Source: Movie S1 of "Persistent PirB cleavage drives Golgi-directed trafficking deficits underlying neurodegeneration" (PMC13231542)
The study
The authors examine proteolytic cleavage of PirB, a mouse membrane receptor that binds amyloid-β, and test whether the resulting fragment affects protein trafficking in cells.

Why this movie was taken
It is a RUSH (retention using selective hooks) assay in live HEK293T cells. A secretory reporter, ssTdtomato fused to streptavidin-binding peptide (shown in grey), is held in the ER by a streptavidin hook. Biotin (40 µM) frees it from the hook so that it can travel onward. Four panels, labelled by co-expressed plasmid: empty vector (top left), full-length PirB (PirB-FL, top right), cleavage-resistant PirB (PirB-mut, bottom left) and the C-terminal fragment (PirB-CTF, bottom right). Cells were scanned every 5 min for 120 min; 00:00 is biotin addition. The clock reads 120:00 in the last frame; the first shows no clock. No organelle marker is shown. The scale bar is unlabelled, probably 10 µm as in the matching figure.

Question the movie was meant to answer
How does the reporter's distribution change over time after biotin, and does it differ between the four conditions?

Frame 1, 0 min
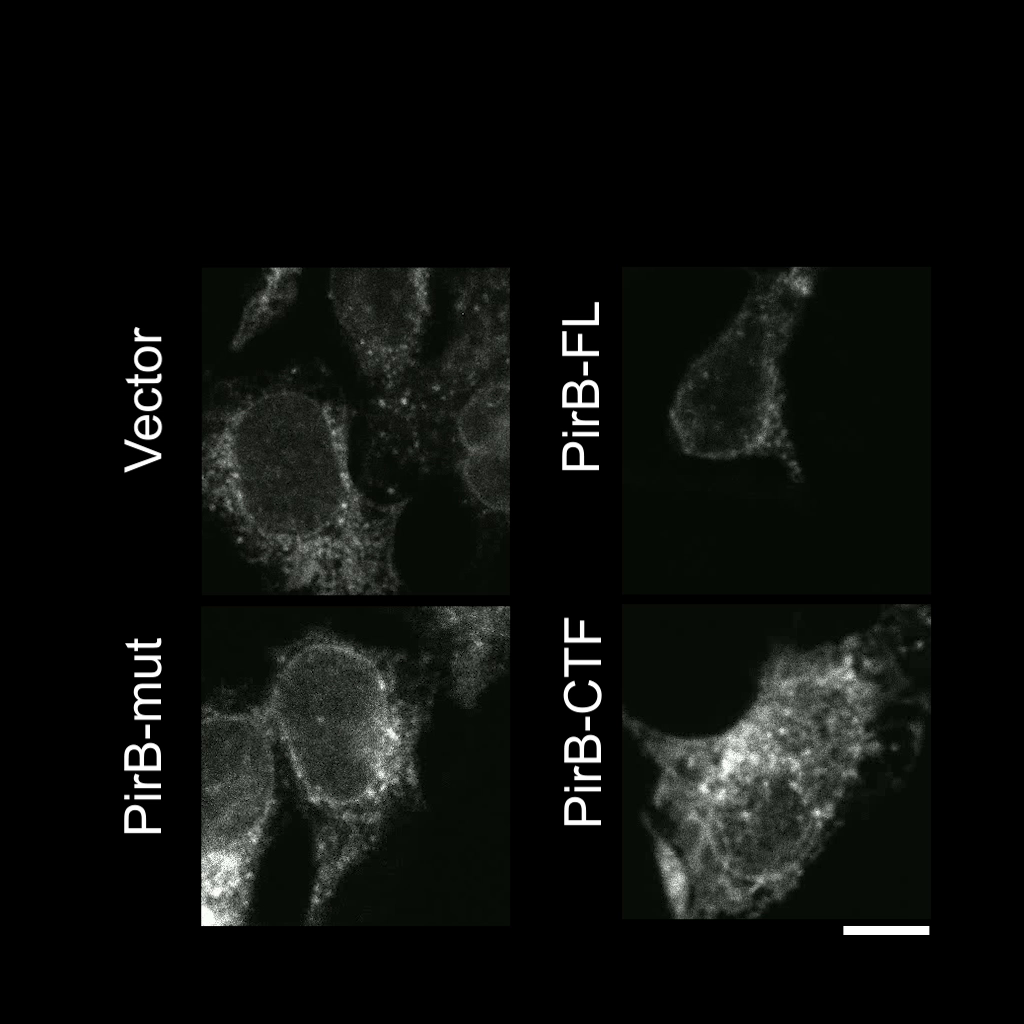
These HEK293T cells are holding a secretory cargo at the start of its route. The signal sequence directs ssTdtomato-SBP into the ER lumen, where the streptavidin hook grips its binding peptide. Biotin occupies streptavidin and displaces the peptide, so a whole cohort of cargo becomes free to leave together. Such cargo normally exits in COPII carriers, gathers in the Golgi next to the nucleus, then moves in post-Golgi carriers to the surface; a soluble reporter is lost from the cell on secretion. The experiment asks whether PirB, and especially its cleavage fragment, alters that passage.

At biotin addition, most reporter still appears to be in the ER: it outlines the nuclear envelope, which is continuous with the ER and clearest in the PirB-mut cell, and fills a granular to reticular cytoplasm in all four conditions. Retention may be incomplete, though. The PirB-FL cell already has a small bright patch at one nuclear pole, the PirB-mut and PirB-CTF cells have brighter juxtanuclear areas, and vector cells contain scattered puncta; these could be dense ER, ER exit sites or leaked cargo in the Golgi, and no marker separates them. The PirB-FL cell is dimmer and the PirB-CTF cell brighter, probably reflecting expression or focal plane, so each cell is best compared with its own start.

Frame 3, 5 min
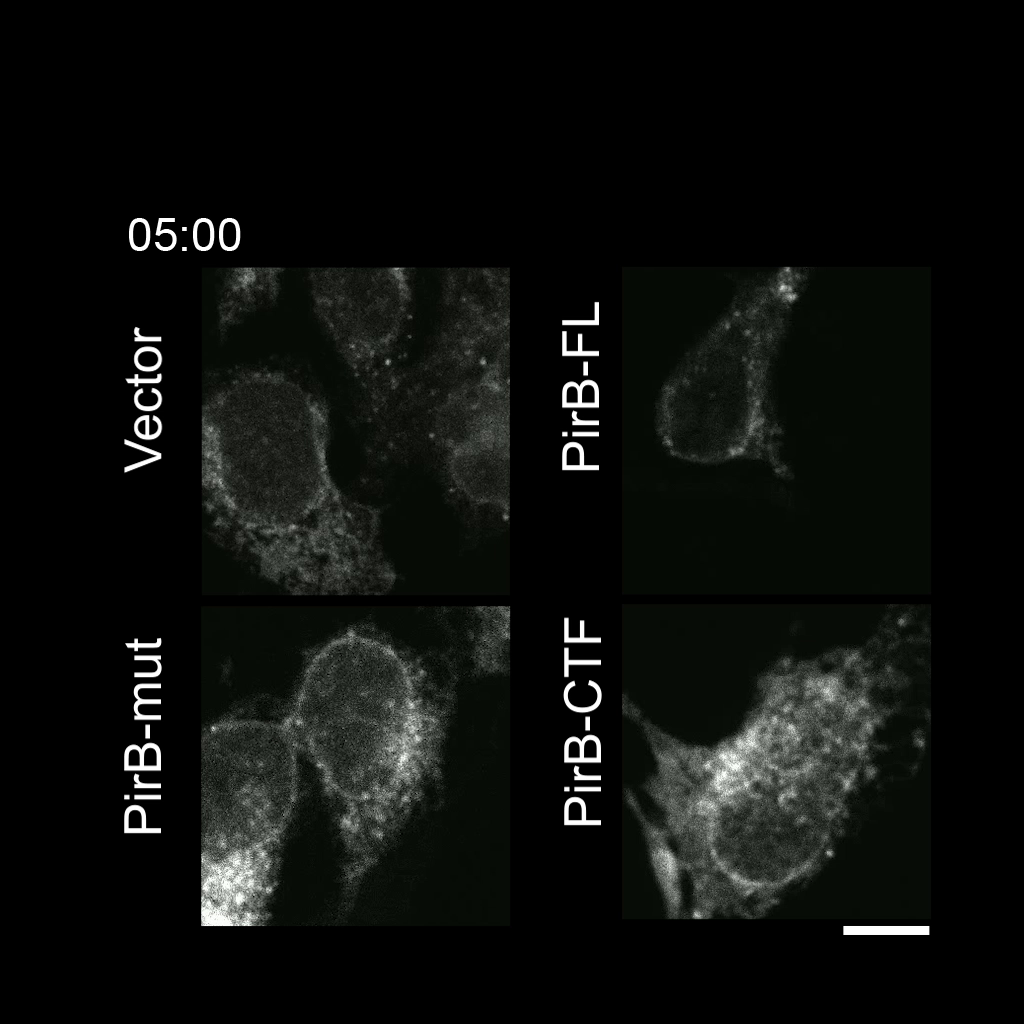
Five minutes after biotin, most of the cargo is still in the ER. Reporter continues to outline the nuclear envelope in all four conditions, now more clearly in the PirB-FL and PirB-CTF cells, and none has yet gathered the bulk of it beside the nucleus. In other RUSH experiments cargo occupies the Golgi at about 15 min (PMC10041652), and a soluble GFP reporter peaks there at 20 to 30 min (PMC6175952), so this lag probably covers biotin entry, unhooking, diffusion through the ER lumen and loading at exit sites.

The first hints of movement come from two cells. The PirB-FL cell slightly brightens the patch at its nuclear pole while its perinuclear ER holds steady or dims a little, as expected if early cargo is arriving at a Golgi there. The main vector cell keeps a fine ER-like network that is already somewhat dimmer, perhaps because export has begun. The PirB-mut and PirB-CTF cells hold their ER signal almost unchanged. The nuclear outlines have shifted, so a different optical slice could contribute to all of these, and no difference between conditions can be claimed yet.

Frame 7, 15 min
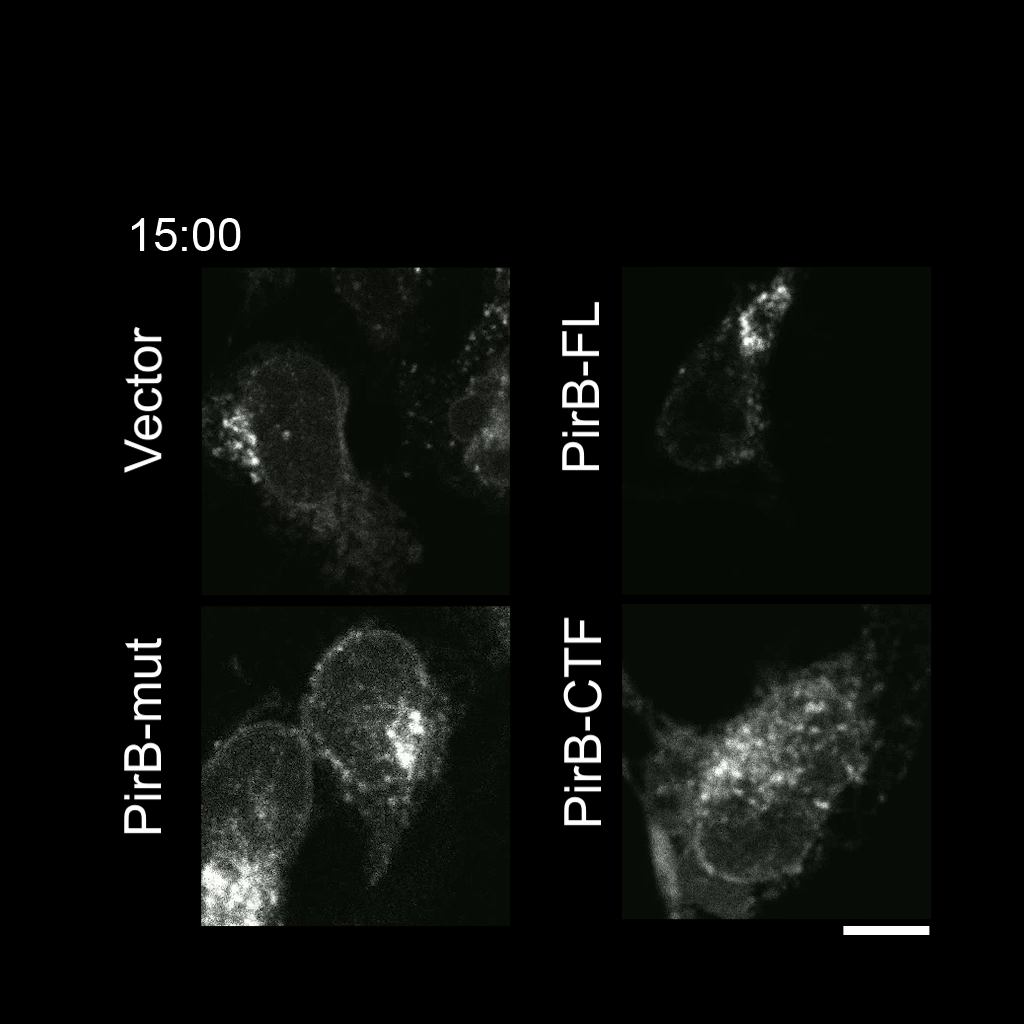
The cargo is now leaving the ER in bulk and collecting at what is probably the Golgi in three conditions, while the PirB-CTF cell lags. In the main vector cell, reporter drains from the ER network, to about half its starting level, as a tight cluster of bright elements forms beside the nucleus. The PirB-FL cell gathers cargo at one nuclear pole, and the PirB-mut cell does so beside its nucleus, though it keeps a visible envelope rim. Gathering was only diffuse at 10 min and sharpened by 15, as expected if COPII-derived carriers converge along microtubules toward the Golgi. The PirB-FL cluster grows from the polar patch already present at biotin addition and the PirB-mut cluster forms on the side that was already brighter, so both cells probably had their Golgi there from the start.

The PirB-CTF cell still holds most of its reporter in its nuclear envelope and a broad granular cytoplasm, slightly more punctate but uncondensed, and its ER signal begins to fall only after 10 min. The fragment may slow ER exit or Golgi delivery, but this single cell also started brighter, so a heavier cargo load or a dispersed Golgi could look similar.

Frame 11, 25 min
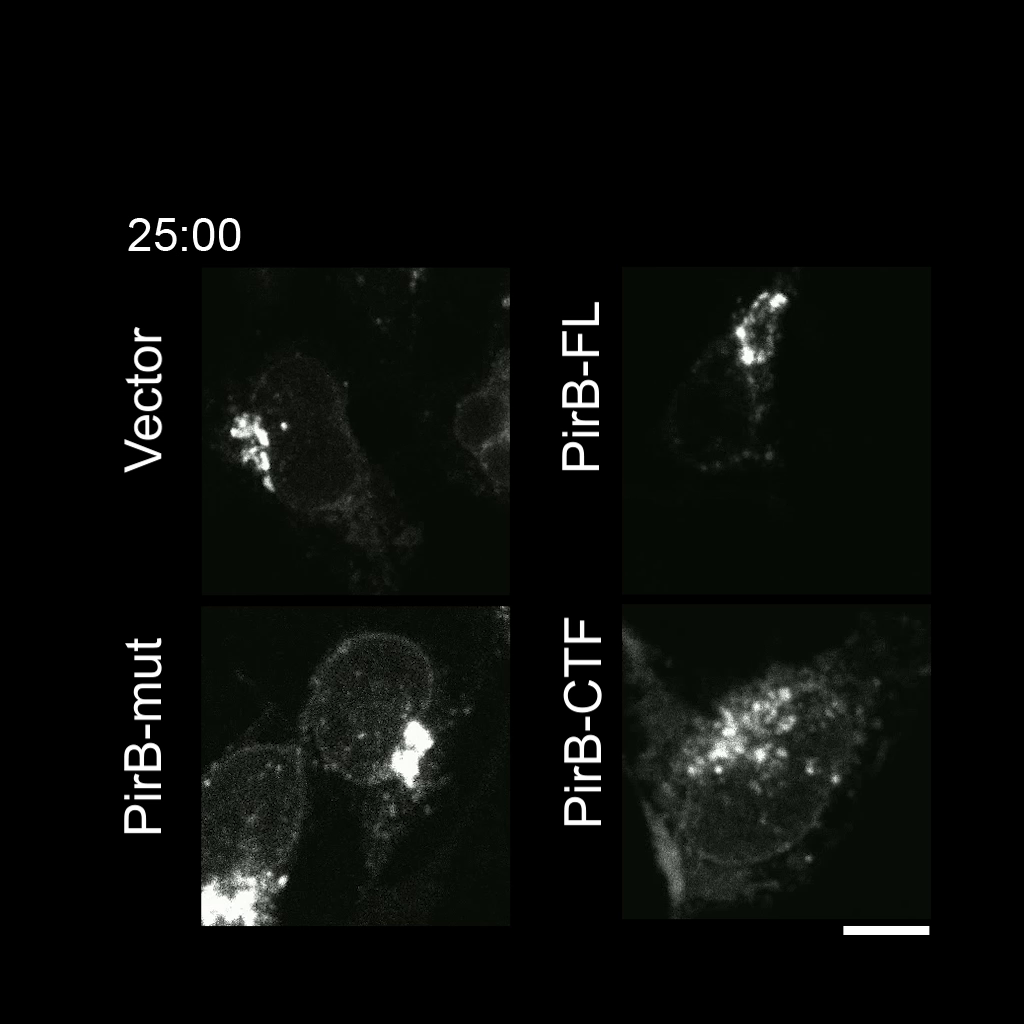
The cargo is now concentrating in the probable Golgi in three conditions, while the PirB-CTF cell is emptying its ER into scattered structures instead. In the vector cell, separate bright elements merge into short, ribbon-like pieces against the nucleus as the ER network fades. The PirB-FL cell clears most of its perinuclear reporter into a looped cluster at the nuclear pole, and the PirB-mut cell packs cargo into one dense juxtanuclear body, now too saturated to compare amounts. Its faint envelope rim suggests some cargo remains in the ER.

The PirB-CTF cell dims its nuclear envelope and reticular haze while discrete puncta stand out, loosely grouped on one side of the nucleus. A shifted focal plane may weaken the rim, but the clearing cytoplasm argues against a complete block at ER exit. Cargo probably sits in ER exit sites, pre-Golgi carriers or a fragmented Golgi, so slow delivery and altered Golgi organization both remain possible.

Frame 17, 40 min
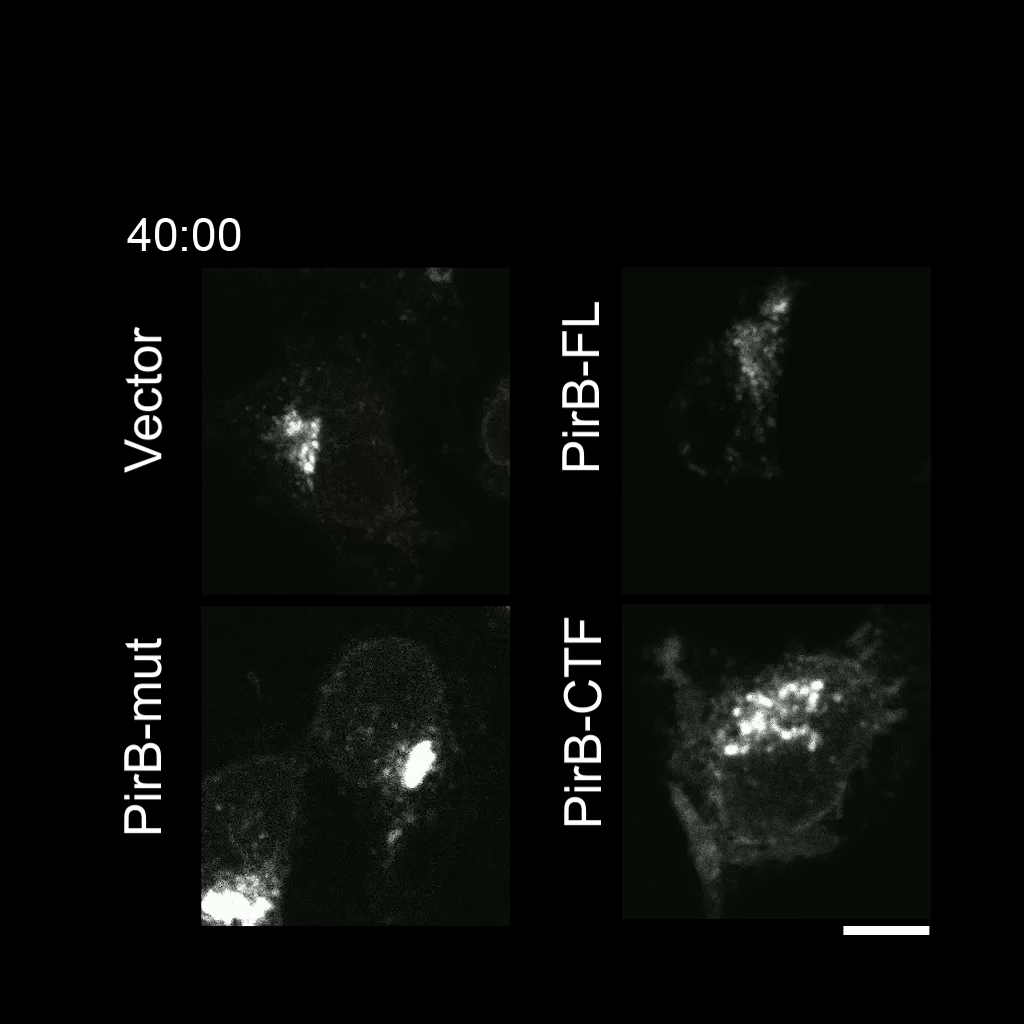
The cells are now at different stages of the route: the PirB-FL cell, and just behind it the vector cell, begin to empty the probable Golgi while the PirB-CTF cell is still filling it. In the PirB-FL cell the looped cluster holds until 30 min, then loses about a third of its brightness and breaks into fine puncta along the nucleus; the vector cluster holds to 35 min and only starts to fade and turn granular at 40, with its ER signal near background. Cargo is probably leaving in post-Golgi carriers, although focus drift could contribute and no fusion with the surface is resolved. The PirB-mut cell drains its envelope rim and tightens its body, whose saturation hides any loss.

The PirB-CTF cell gathers its scattered puncta into brighter, chain-like elements beside the nucleus, so delivery looks slowed rather than blocked, and its Golgi probably stays less compact. Its envelope stays labelled, clearest at 35 min, and its cytoplasm still carries roughly half of its starting signal, little less than at 25 min, so a sizeable ER pool remains when the vector cell's is almost gone. Heavier cargo load in this one cell remains an alternative.

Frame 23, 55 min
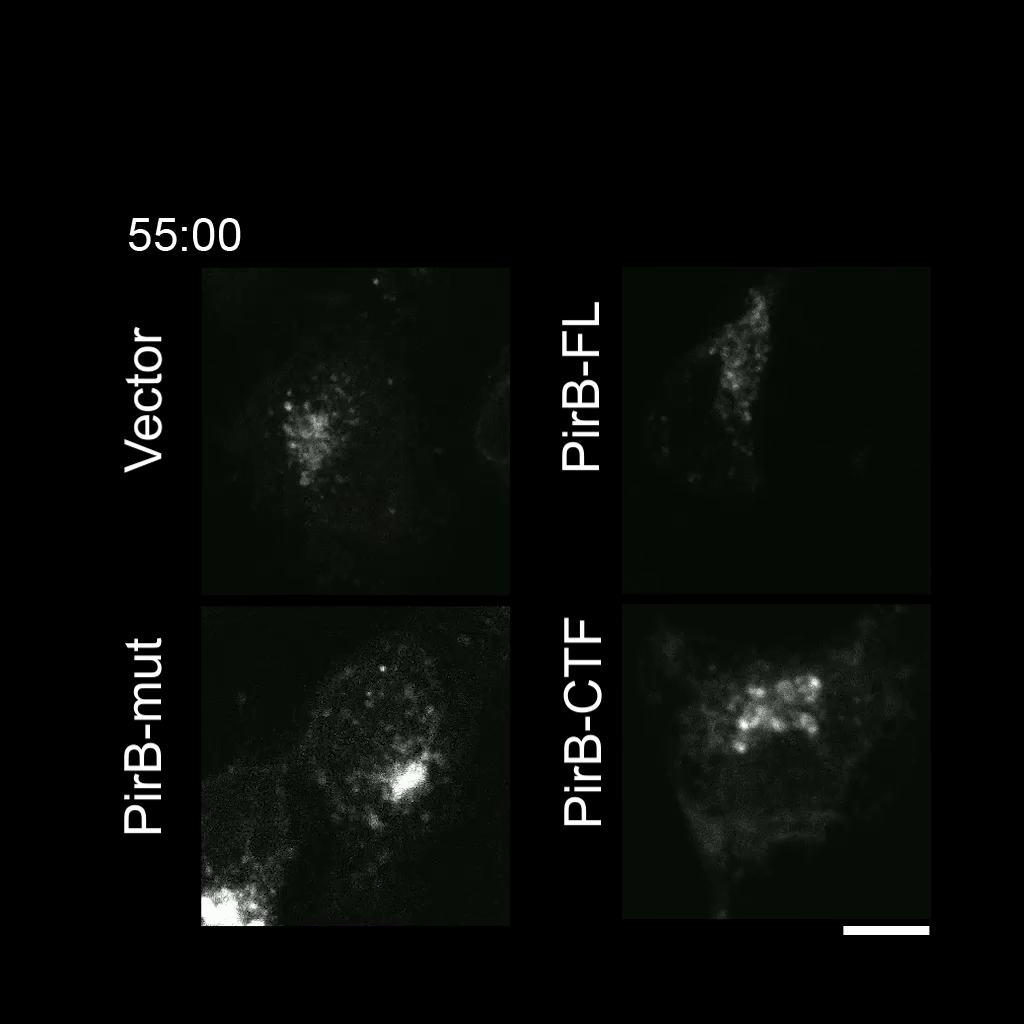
The vector, PirB-FL and PirB-mut cells have passed from filling the probable Golgi to emptying it. The PirB-mut cell shows this best: its saturated core shrinks to about a third of its 40-min area while puncta multiply through the surrounding cytoplasm, clearest at 50 to 55 min, as expected if post-Golgi carriers are budding and moving outward. Puncta now also lie across the nuclear area, so a shift to a plane above the nucleus may contribute. The vector cell loses nearly half of its cluster's brightness and turns it into a loose cloud of puncta, and the PirB-FL cell fades by about a third.

The PirB-CTF cell dims too, but in a different way: its juxtanuclear elements and its periphery drop together by nearly 30% in the single step from 40 to 45 min, then flicker up and down together. Export from one compartment would not do that, so a change of focal plane probably explains most of the fall and of the lost nuclear rim. Relative to the periphery, the cluster keeps its share and even gains slightly, so there is no sign yet that this cell has begun net Golgi emptying. It keeps coarse clumps beside the nucleus with few distinct carriers around them, which would fit slow Golgi exit.

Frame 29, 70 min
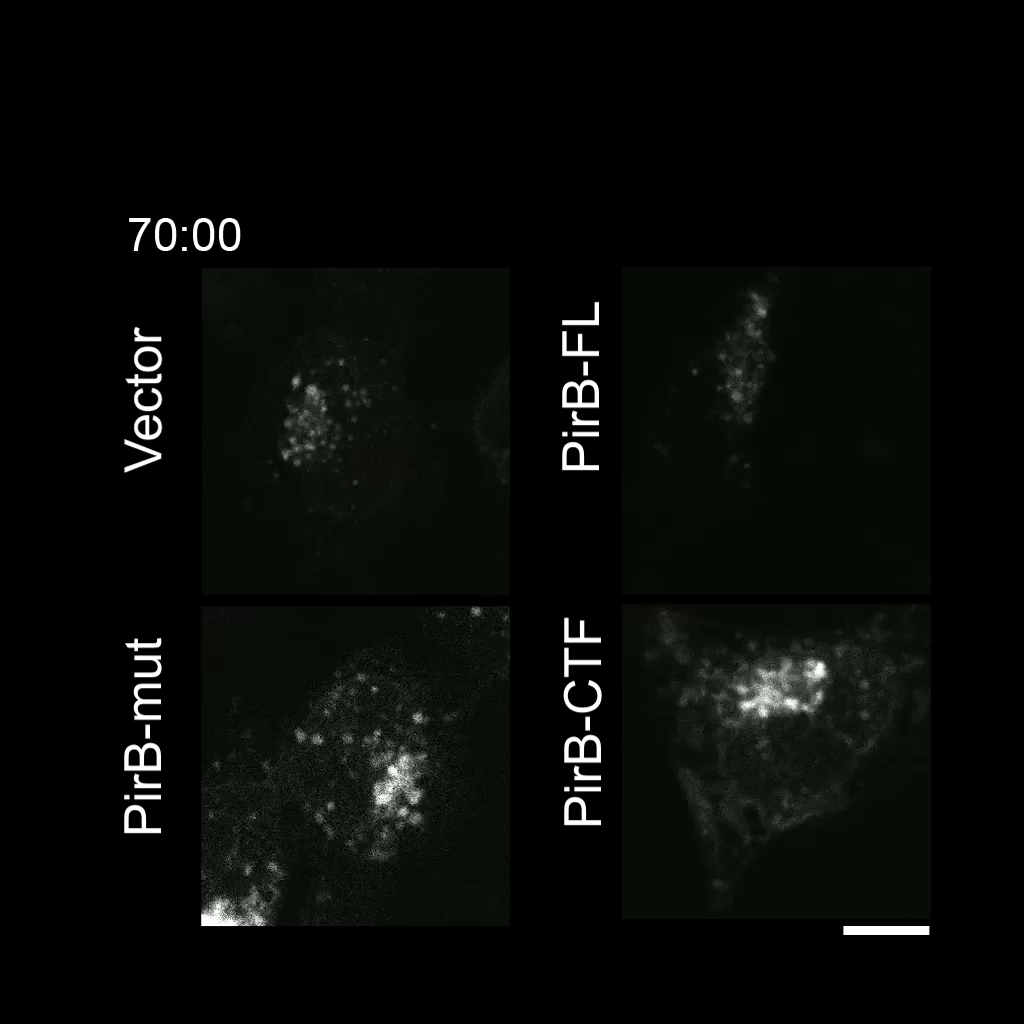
The vector, PirB-FL and PirB-mut cells keep dispersing cargo from the probable Golgi, while the PirB-CTF cell still holds it there. The PirB-mut cell shows the largest change: its compact body loosens by 60 to 65 min and by 70 min is a cluster of rounded globules, with coarser puncta around the nucleus. The vector cell's cloud also resolves into fewer, rounder puncta, and the PirB-FL cluster thins and dims. These are probably post-Golgi carriers, but their size and roundness would also fit endosomes or lysosomes receiving some cargo.

The PirB-CTF cell keeps its juxtanuclear cluster, which looks brighter and more interconnected at 70 min. Its periphery brightens and sharpens in the same frame, so better focus explains at least part of that. The peripheral network remains labelled, so late ER delivery could be replenishing the Golgi, with slow exit an alternative. Small puncta nearby argue against a complete exit block.

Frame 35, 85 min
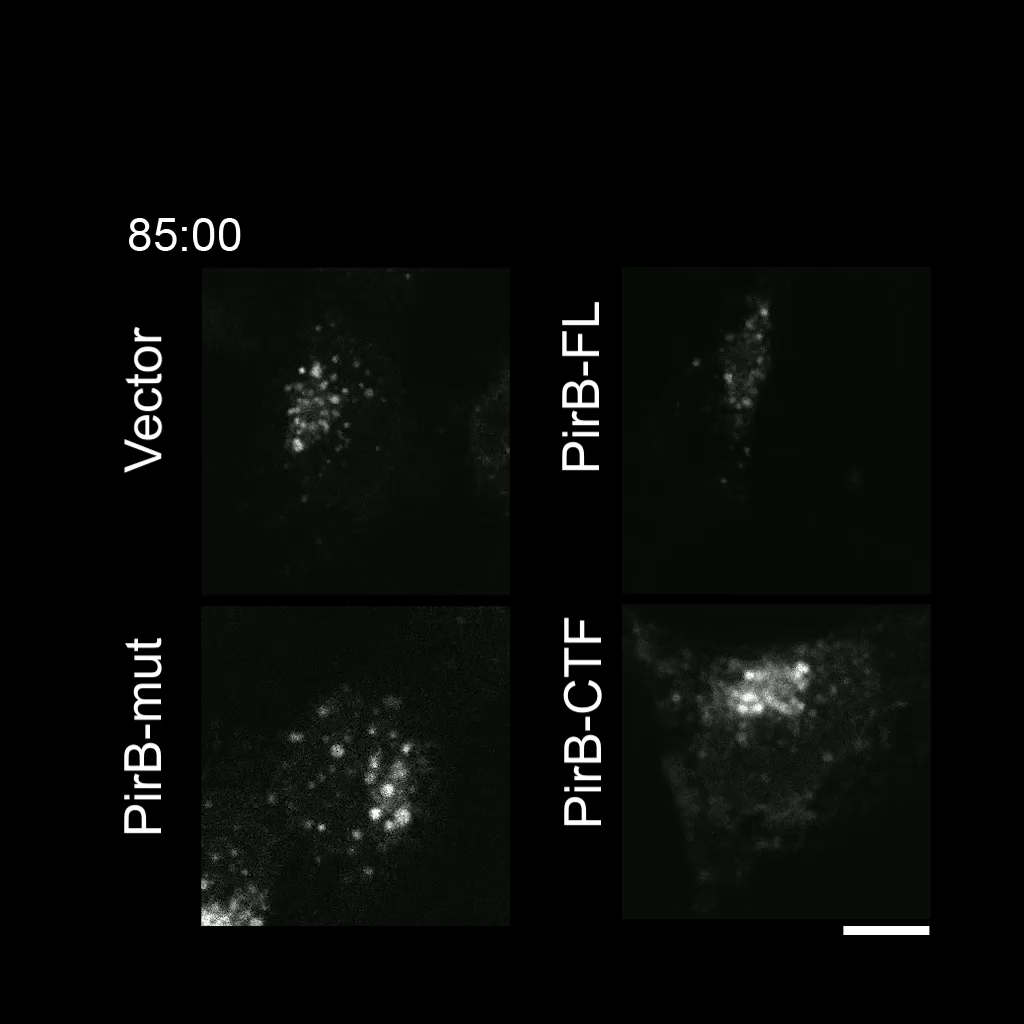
The vector and PirB-mut cells now gather their remaining cargo into separate vesicle-like compartments, while the PirB-CTF cell still keeps a coherent juxtanuclear cluster. The PirB-mut cell changes most: its loosened body breaks up steadily into discrete globules by 85 min, and the neighbour at the panel edge also turns its saturated mass granular. The vector cell loses almost no signal overall, yet its puncta brighten and stand out as the diffuse haze between them clears, so cargo is probably being concentrated into them, although sharper focus may help. The PirB-FL cell thins slightly to fine puncta. Post-Golgi carriers usually reach the surface within minutes, so a lingering, brightening population makes endosomes or lysosomes more likely; red fluorescent proteins can stay visible there, as mCherry resists acid quenching (PMC3931630).

The PirB-CTF cell changes little. Its cluster and its peripheral signal both stay near their 70-min levels, with the periphery now more broken into patches and puncta. A steady ER pool could still be feeding a steady Golgi, or both exits could be slow; this cell's heavier starting load remains an alternative.

